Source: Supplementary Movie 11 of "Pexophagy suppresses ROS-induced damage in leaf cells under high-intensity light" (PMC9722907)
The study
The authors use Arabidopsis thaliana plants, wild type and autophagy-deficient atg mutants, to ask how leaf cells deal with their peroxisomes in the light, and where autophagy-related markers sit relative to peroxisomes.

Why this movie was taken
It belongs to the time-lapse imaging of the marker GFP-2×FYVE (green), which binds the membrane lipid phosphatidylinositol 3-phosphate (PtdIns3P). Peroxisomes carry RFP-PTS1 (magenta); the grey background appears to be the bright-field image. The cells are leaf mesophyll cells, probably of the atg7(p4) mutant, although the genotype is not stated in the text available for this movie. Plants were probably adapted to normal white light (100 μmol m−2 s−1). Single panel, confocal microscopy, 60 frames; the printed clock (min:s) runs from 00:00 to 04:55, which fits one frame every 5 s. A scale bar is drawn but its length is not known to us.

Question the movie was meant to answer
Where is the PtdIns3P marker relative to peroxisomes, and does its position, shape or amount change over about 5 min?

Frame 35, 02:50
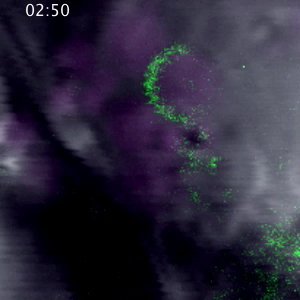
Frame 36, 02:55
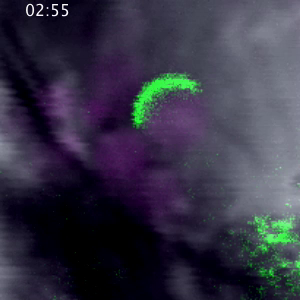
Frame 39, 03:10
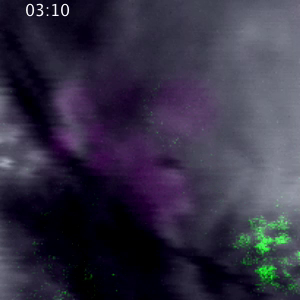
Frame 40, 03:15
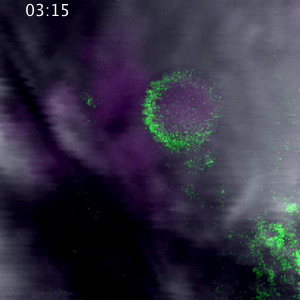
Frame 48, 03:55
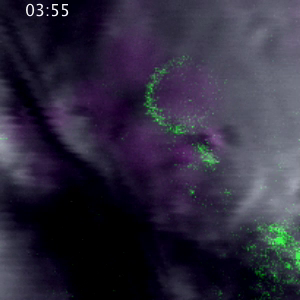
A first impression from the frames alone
The PtdIns3P domain drops abruptly from a dense, compact crescent to a weak, thin one and stays weak. Seen: the crescent is dense and sharp at 02:55, uniformly sparse at 03:05 and almost absent at 03:10. It returns from 03:15 as a thinner, grainier and somewhat longer arc. It stays weaker than before even around 03:55-04:00, when the far rim is nearly clear and the matrix is a full-sized disc, so the cup should again be side-on. The distant PtdIns3P membranes remain bright through 03:10-03:35, so bleaching alone does not explain an abrupt drop. Much of the fading precedes the bright-field change at 03:10. The notes favour tilt and focus, which remain likely. Lasting dimness in an apparent side view also leaves room for real PtdIns3P turnover, release of marker or partial shedding of membrane, a transient association of the phagophore machinery with a peroxisome that is not consumed.

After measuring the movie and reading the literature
Fading peroxisome cap, probably an optical-section effect
On one leaf peroxisome, a bright lipid-marker cap nearly vanished twice in five minutes and came back both times (1 of 2 fully), each time when the whole picture changed; it most likely left a thin optical slice, but without 3D data real loss of the marker cannot be excluded.

A cup of PtdIns3P on a peroxisome marks where an engulfing membrane may form. If such a cup vanished from an intact peroxisome in atg7 cells, it could mean an abandoned attempt. The needed test, a z-stack summing the whole cup, does not exist, so cause is inferred; everything below concerns one peroxisome.

The fall is real. Green drops from 160.7k at 02:55 to 13.0k at 03:05 and nearly nothing at 03:10, then returns at 75.3k. RFP and distant green hold steady through the first ten seconds, so bleaching is not the cause. Afterwards total green stays low, though its peak climbs back to 66-73% by 04:20-04:25.

The same peroxisome faded in frames 1-4 as well, then exceeded its starting brightness in frames 11-14. So 2 of 2 fades returned, 1 of 2 fully. Both returns coincide with large changes of the whole field: frames 10-11 rank 9 and 4, and frame 40 ranks first, among 58 transitions. At each return the RFP disc also narrows, as if cut away from its equator, and at frame 40 the arc lengthens and changes its bright side. I therefore favour a section effect, about 0.65.

Several measurements oppose this. The falls at frames 3, 37 and 38 have no whole-field step, and overall green change does not follow field change. Sideways movement does not predict fading: green fell 4.8-fold with a 1 px shift, while 15-19 px shifts caused no collapse. From 03:40 the disc recovers its width while total green remains low, as the first reader argued, and field steps at frames 50 and 55 did not restore a dense crescent. Local tilt out of plane could explain the falls but was not measured. ATG18a-GFP exchanges on such peroxisomes within seconds, so real marker release, about 0.2, is kinetically possible.

The movie file is faulty: the frame stamped 02:50 duplicates 04:15. No independent case appeared in 3 other time-lapse movies; Movie 10 loses RFP as well as green.

The paper does not describe the later fade in the figures and passages opened. Its Supplementary Fig. 14c presents the earlier dim-to-ring change as marker surrounding the peroxisome, at frames where the entire field changes. Caution about reading engulfment from a single plane is the useful result. Known omegasome loss is slow constriction, which this does not resemble. Verdict: probably a section artefact; reversible marker loss remains open.

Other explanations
1. Real PtdIns3P turnover or marker release, about 0.2. For: falls without field steps, steady RFP and distant green, lasting low total in a disc of recovered size; ATG18a-GFP on atg7 peroxisomes exchanges within seconds, mean recovery near 90% at 60 s, n=5, so the time scale is possible for a related probe. Against: full reversal of the first fade; 2 of 2 returns on field changes. GFP-2xFYVE exchange itself was not measured in the material read.
2. Partial shedding of membrane, about 0.04. For: green patches below the peroxisome after 03:15. Against: no detachment seen.
3. Assembly error as main cause, about 0.08. For: duplicated frame, block steps; frame 39 resembles frames 4-9 a little more than its own later block does. Against: frames 36-38 are continuous.
4. Bleaching alone, about 0.03: contributes later, cannot give the fall and return.

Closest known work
Nearest: PMC9722907 (source, opened). Same object, marker and cup/ring forms, gradual surrounding, exchange of ATG18a-GFP by FRAP. Left as new: only the unreported fades, of doubtful cause.
PMC10329651 (passages opened): DFCP1 omegasomes in human cells constrict and vanish, mean lifetime about 330 s. Same: transient PtdIns3P-binding structure. Differs: shrinkage over minutes; here a fade within about 15 s, without clear shrinkage during the fall.
PMC9562894 (passages opened): omegasomes shrink and disappear when the autophagosome is complete; differs likewise.
PMC10050702 (not opened, abstract only): FYVE3, a PtdIns3P effector in Arabidopsis autophagy.

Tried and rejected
Whole-field step as cause of the falls: rejected for frames 3, 37 and 38; it fits the returns only. In-plane motion as predictor of fading: rejected. Mid-scan refocus in frames 10 and 39: no clean split line. Distant green as a standard: unstable, may include chloroplast signal. RFP rising whenever green vanishes: fails at frames 1-2. Green circle fits hit bounds in frames 35 and 45-51, repeated from set centres; RFP disc fits are approximate and hit bounds in frames 11-12 and 59, with very weak amplitude in 55-60. Bright-field correlation outside the peroxisome at frame 11 (0.71) is not exceptional by itself, since frames 15 and 19 reach 0.71. Movie 10: green 216k to 6k and RFP 686k to 250k, so focus loss. Movie 7 shows an almost green-free cluster at 00:50 before bright green, but its identity between frames is unproven.

